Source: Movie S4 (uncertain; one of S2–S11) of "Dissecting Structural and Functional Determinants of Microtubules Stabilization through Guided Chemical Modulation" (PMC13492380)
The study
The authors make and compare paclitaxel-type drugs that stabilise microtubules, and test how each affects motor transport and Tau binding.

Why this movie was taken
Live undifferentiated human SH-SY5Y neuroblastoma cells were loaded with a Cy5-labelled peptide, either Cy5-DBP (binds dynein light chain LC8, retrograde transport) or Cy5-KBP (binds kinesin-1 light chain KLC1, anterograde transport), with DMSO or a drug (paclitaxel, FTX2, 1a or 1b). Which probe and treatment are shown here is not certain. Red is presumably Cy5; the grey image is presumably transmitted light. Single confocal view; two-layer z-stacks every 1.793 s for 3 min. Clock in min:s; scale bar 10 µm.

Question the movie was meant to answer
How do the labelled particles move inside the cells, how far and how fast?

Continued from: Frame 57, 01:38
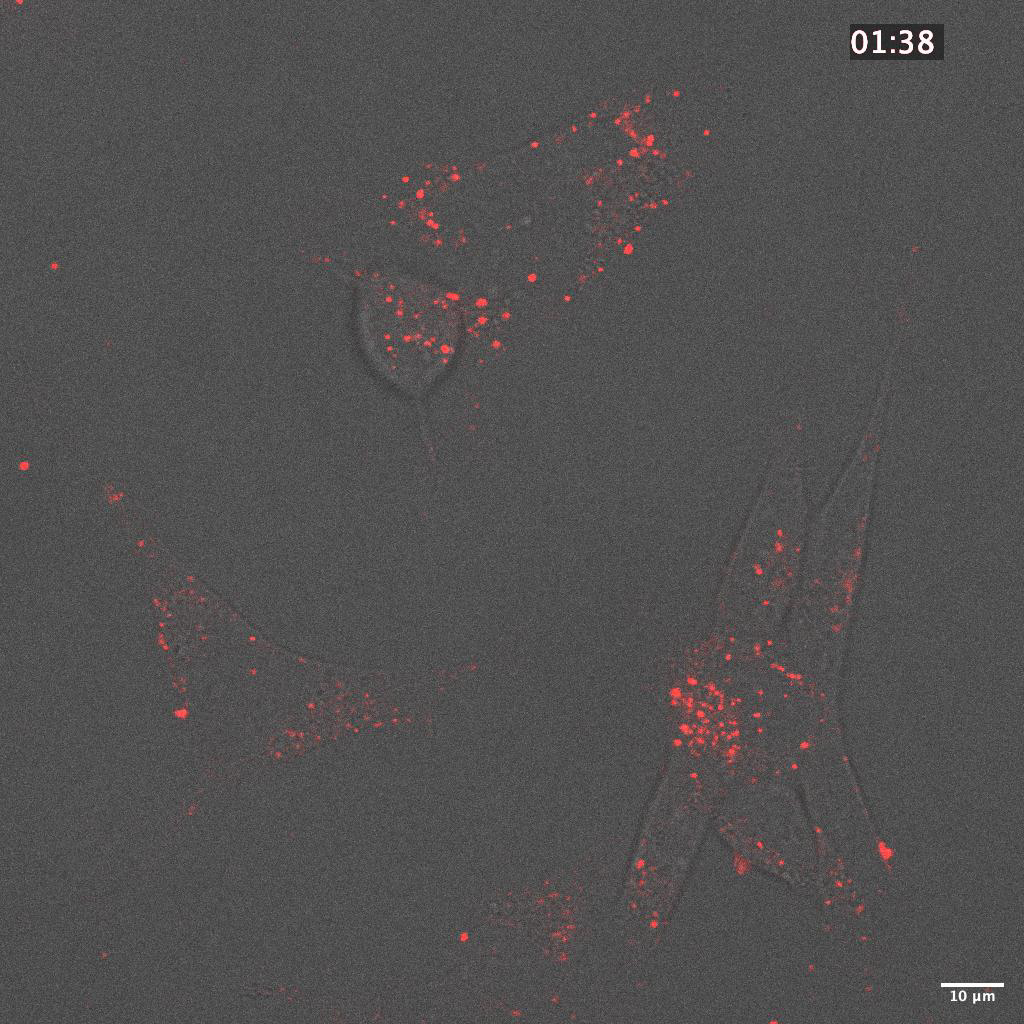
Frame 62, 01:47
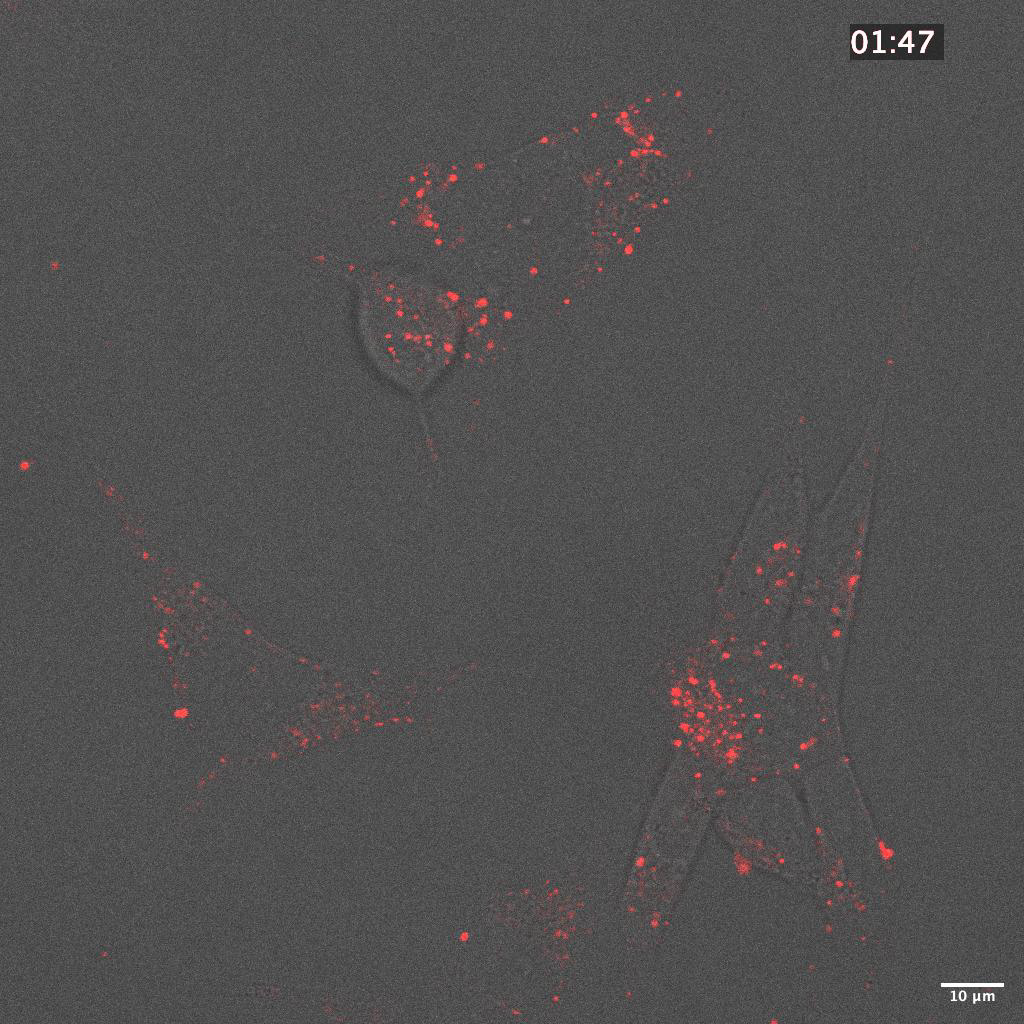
The cells again move only scattered cargo, in small steps. Along the upper cell's margin, a punctum parked between the two clusters advances about 2 µm toward the denser cluster over some 5 s from 01:42, fastest at the start (near 0.7 µm/s). That fits a brief motor run, but the margin's track polarity is unclear, so the motor cannot be named. Puncta elsewhere on that margin barely move, so the cell edge is not sliding as a whole. Between the rounded and upper cells, the large punctum gains about another micrometre away from the rounded cell and parks by about 01:42.

In the neighbouring cell's long arm, a punctum edges about 2 µm toward the cell body while the group at the tip does not follow, so slow dynein-driven transport remains more likely than retraction. In the broader of the spindle group's upper processes, two puncta close together over the last few seconds, probably meeting rather than fusing, and the punctum near the tip that had come inward moves about 1 µm back out.

In the adjacent thin process, one punctum appears in the outer part at about 01:45 without a traceable path, which may be focus change. The dense central puncta remain confined.

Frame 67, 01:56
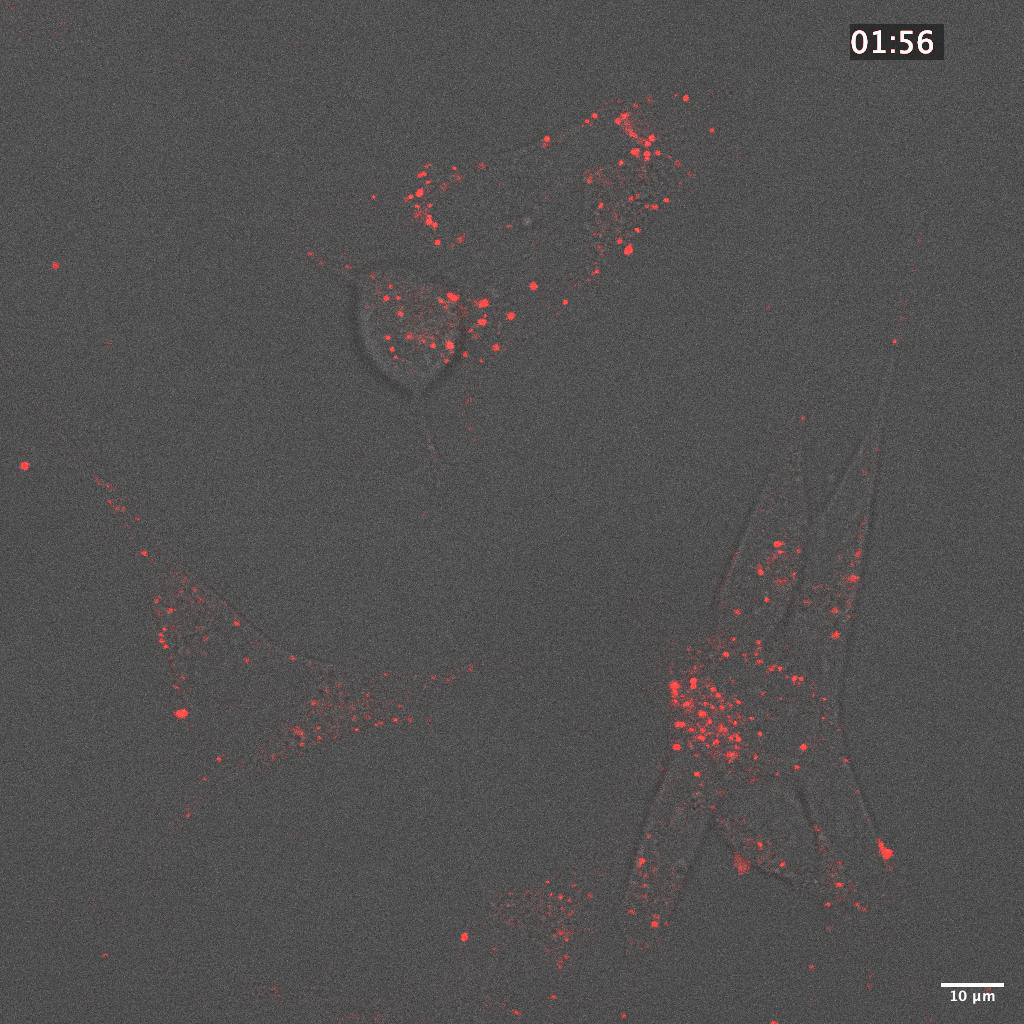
The cells again run isolated cargo, and two vesicles now retrace their earlier paths. Between the rounded and upper cells, the large punctum that had moved away from the rounded cell and parked for about 10 s turns around near 01:52 and comes back about 2 µm by 01:56, near 0.6 µm/s. On the upper cell's margin, the punctum that had left the denser cluster also heads back, by about 2 µm. A stuck particle would do neither; reversal after a pause fits motors of opposite direction taking over on one vesicle. In reconstituted vesicles, dynein and kinesin-3 alone produce such pauses and reversals, without any regulator [PMC10662051]. Which cell owns the large punctum is unclear, so neither leg names a motor.

In the thin spindle process, the punctum that appeared in the outer part advances about 3.3 µm farther outward, averaging near 0.4 µm/s and fastest around 01:49–01:52. Cargo in the shaft behind it does not follow, so transport fits better than extension of the whole process. Kinesin is likely if plus ends face the tip. The earlier lead punctum lay farther out when it faded, so this is probably another vesicle.

The dense central puncta remain confined; dimming inside the rounded cell is probably focus loss.

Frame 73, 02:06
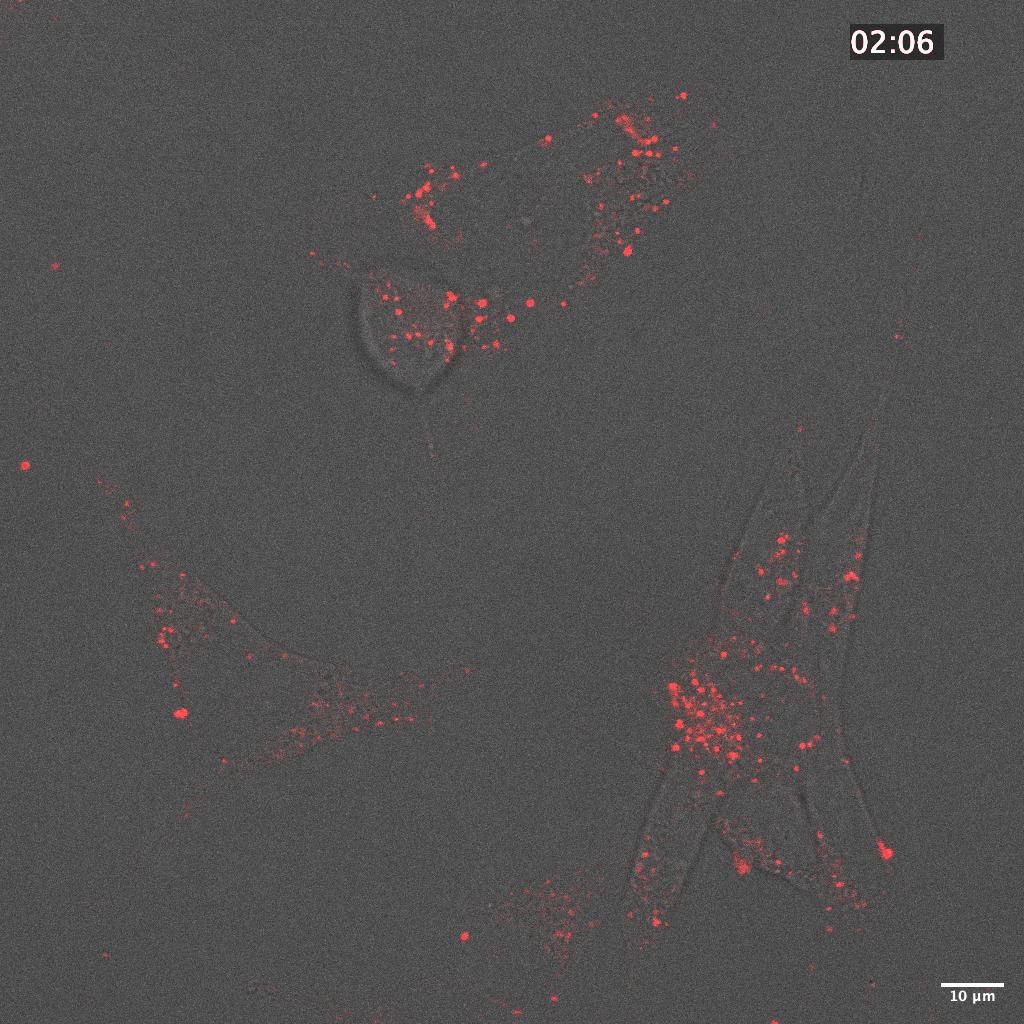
The cells keep the recently restarted cargo going, then park it. Between the rounded and upper cells, the large punctum covers almost 3 µm more by about 02:03, near 0.4 µm/s, then halts among smaller puncta that hardly moved. With its earlier segment, this makes one run of roughly 5 µm in 10 s, among the longest seen here. Its steady pace supports motor transport along a single track rather than a brief jump, and its halt could be a roadblock, detachment or opposing motors. Since its cell and track polarity remain unclear, the motor cannot be named.

In the thin spindle process, the outward runner gains only about 1 µm, so its run is essentially over. Near the tip of the neighbouring broader process, a punctum creeps about 1.5–2 µm toward the cell body, mostly after 02:01. This could be slow dynein transport or slight tip retraction. The dense central puncta remain confined.

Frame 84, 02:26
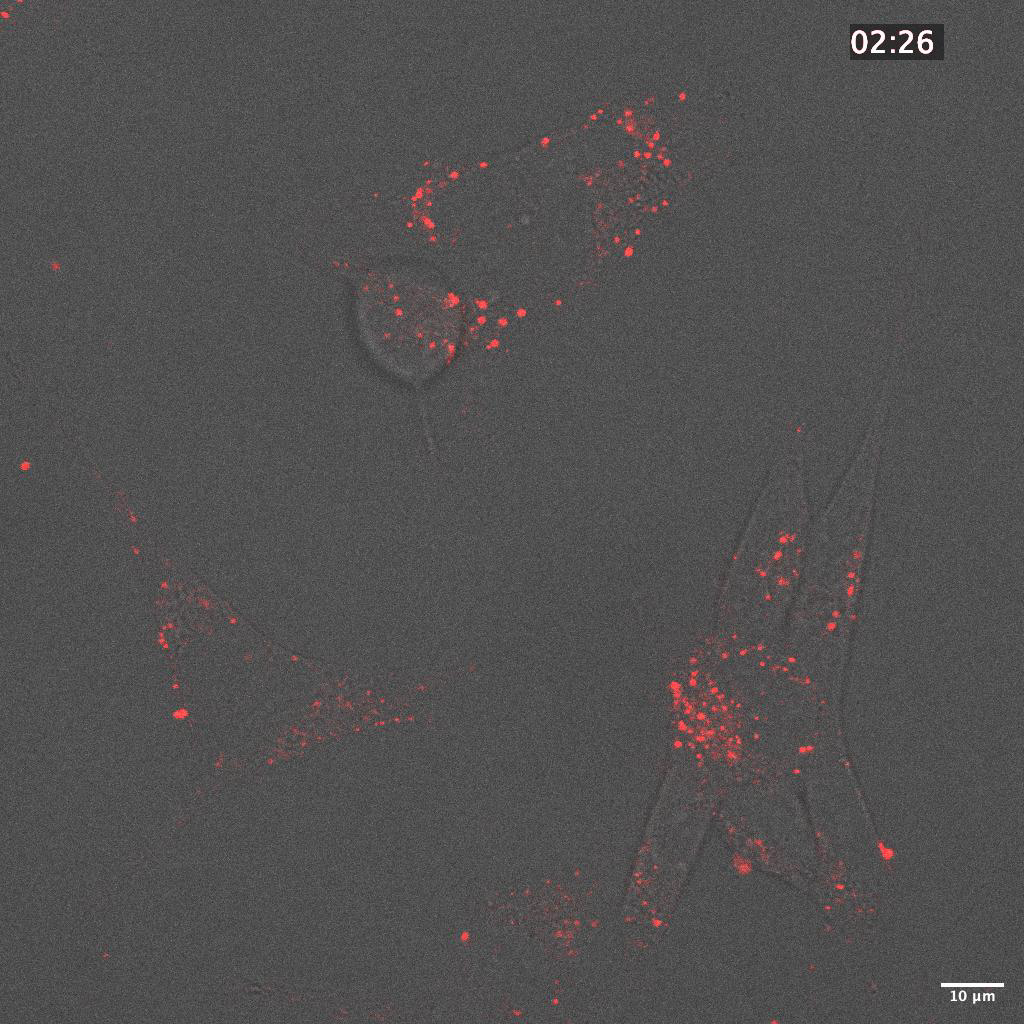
The cells still leave most cargo parked, but one vesicle reverses direction. Near the tip of the broader spindle process, the punctum that had been creeping toward the cell body goes about 2 µm farther by 02:10, then creeps back outward over some 16 s, ending close to where it began. A lone motor would not turn around, so opposing dynein and kinesin on one vesicle are probable, although back-and-forth movement of the tip is not excluded.

Between the rounded and upper cells, two large puncta drift 1.5–2 µm toward the rounded cell, near 0.1 µm/s, while their nearest neighbours barely shift. This is far slower than the earlier run there, suggesting hindered transport or local cytoplasmic movement.

In the thin spindle process, the outward runner fades from view, so its fate is unknown, while a compact cluster in the shaft separates into distinct puncta. The dense central puncta remain confined.

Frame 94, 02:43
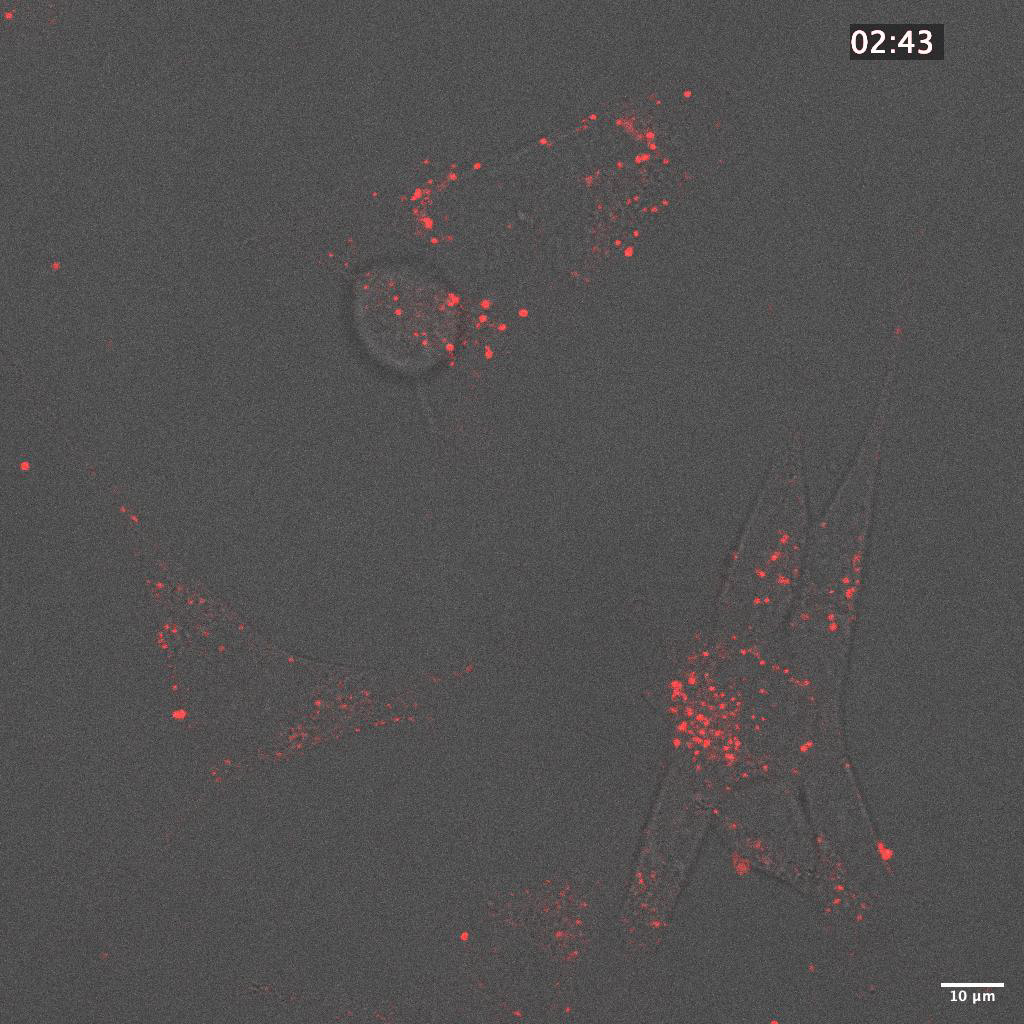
The cells move little cargo, again in slow, separate steps, while the rounded cell begins to draw up its pointed lower end. That end retreats between 1 and 2 µm here and leaves a thin strand behind, as when a cell rounds up and peels off its attachment. Beside this cell, the lowest of the large puncta waits until about 02:34, then shifts nearly 2 µm away from its neighbours over some 9 s. At roughly 0.2 µm/s this is slow for a motor run, so it is probably hindered transport, a loosening tether or local shift caused by the changing cell. Most neighbours barely move, which argues against flow of the whole region.

Near the tip of the broader spindle process, the punctum that reversed earlier slips inward again by about 1–1.5 µm by 02:34, then dims and is lost. Repeated back-and-forth over the same short stretch suits opposing motors, but the tip itself could be moving. Cargo in the shaft behind stays nearly in place.

Far out in the thin spindle process, a punctum becomes visible around 02:38 and then holds still. It lies within about a micrometre of where the outward runner parked, so it is probably that vesicle back in focus. The dense central puncta remain confined.

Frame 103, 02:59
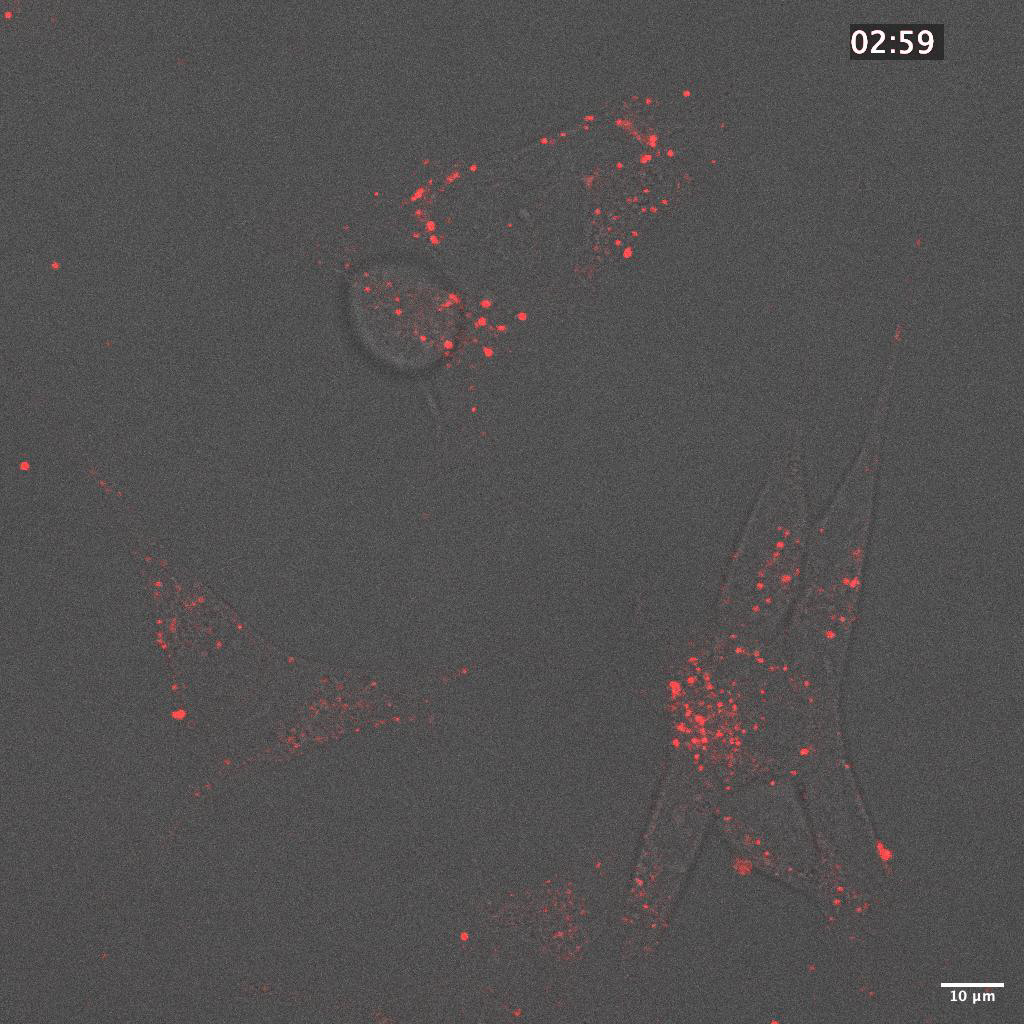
The cells end the recording still running a few vesicles while most stay parked. In the neighbouring cell's long arm, a punctum moves about 3.4 µm toward the cell body from around 02:48, near 0.3 µm/s. Farther out in the same arm, dim puncta now lie several micrometres closer to the tip than before; if they are the same vesicles, they moved outward. Traffic in this arm therefore runs inward and probably outward together, as it has before, though the outward part rests on dim, interchangeable spots.

Below the rounded cell, a punctum becomes clear around 02:47 and holds still until 02:54. A punctum of similar brightness then stands about 3.3 µm closer to the cell, most of that gap arising within one 2 s interval. This is probably one fast run, above 1 µm/s, but a swap between two vesicles is possible. The rounded cell keeps drawing up its lower end, more slowly.

In the thin spindle process, two puncta in the shaft separate by an extra micrometre or so, mostly near the end, while the far one stays parked. The dense central puncta remain confined. Over three minutes, runs in both directions, long pauses and reversals of single vesicles fit bidirectional transport but cannot identify the probe or drug.

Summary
These SH-SY5Y cells keep most of the peptide-bearing puncta, probably vesicles or endosomes, parked or confined, while a few make short directed runs and some turn back. From other work, kinesin-1 moves cargo toward microtubule plus ends and dynein toward minus ends; dynein and kinesin-3 on one vesicle are enough to give runs, pauses and reversals in vitro [PMC10662051].

In the thin spindle process, one punctum advanced about 3.5 µm by 00:14, stalled, gained 2 µm more by 00:40 and parked. From about 01:00 it crept back, then ran inward near 0.4 µm/s, passing its starting place by 01:35. A second punctum ahead of it crept outward meanwhile, and a third ran outward by 01:56. Between the rounded and upper cells, a punctum moved almost 3 µm one way from 01:31, paused about 10 s, then came back roughly 5 µm from 01:52 to 02:03. A punctum on the upper cell's margin ran about 4 µm away from a cluster by 01:24 and returned part of the way by 01:56. In the neighbouring cell's long arm, cargo moved both ways at once around 01:10. The dense central group remained confined. Opposing motors on single vesicles explain this best, but no motor was seen directly.

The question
The movie answers this partly. Of all positions that could be followed for 18 s, about 86% changed by less than 1 µm and only about 3% by more than 2 µm. Traceable runs usually cover 2–5 µm, with pauses from seconds to tens of seconds. Faster runs reach about 0.4–1 µm/s and slow drifts 0.1–0.3 µm/s. Both inward and outward movements occur, sometimes by the same vesicle.

The frames at 00:00, 00:40 and 01:24 show the outward gain and return in the thin process, and 01:38, 01:47 and 02:06 bracket the reversal between the rounded and upper cells. Lost or swapped dim spots make the percentages approximate. File order makes the dynein-binding probe with FTX2 probable, but the frames cannot confirm it. A single field from what is probably the untreated dynein-probe movie gave nearly the same percentages; one field each cannot test a drug effect. The authors report that, with the dynein probe, only paclitaxel shortened particle displacement.

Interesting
1. The rounded cell loses its pointed lower end between 00:00 and 02:59, drawing it up by about 5 µm, more than half of that after 02:06, and leaves a thin strand behind. This could be detachment, contraction, stress or mitotic entry. I am fairly sure of the shape change, not its cause. Longer imaging with chromatin, viability and adhesion markers would test it.

2. In the upper cell, puncta are more clearly strung along the upper margin at 01:38 and 02:59 than at 00:00, and at least one ran along it in both directions. They may follow a peripheral microtubule bundle, possibly one favoured by a taxane, but focus could contribute. Confidence is moderate for the arrangement, low for the cause. Imaging labelled microtubules with and without drug would test it.

3. A bright deposit at one lower spindle-process end barely moves throughout. It could be trapped endosomes or peptide stuck outside the cell. I am confident that it persists, not that it is internal. Membrane and endosome markers, extracellular quenching and photobleaching recovery would separate these possibilities.

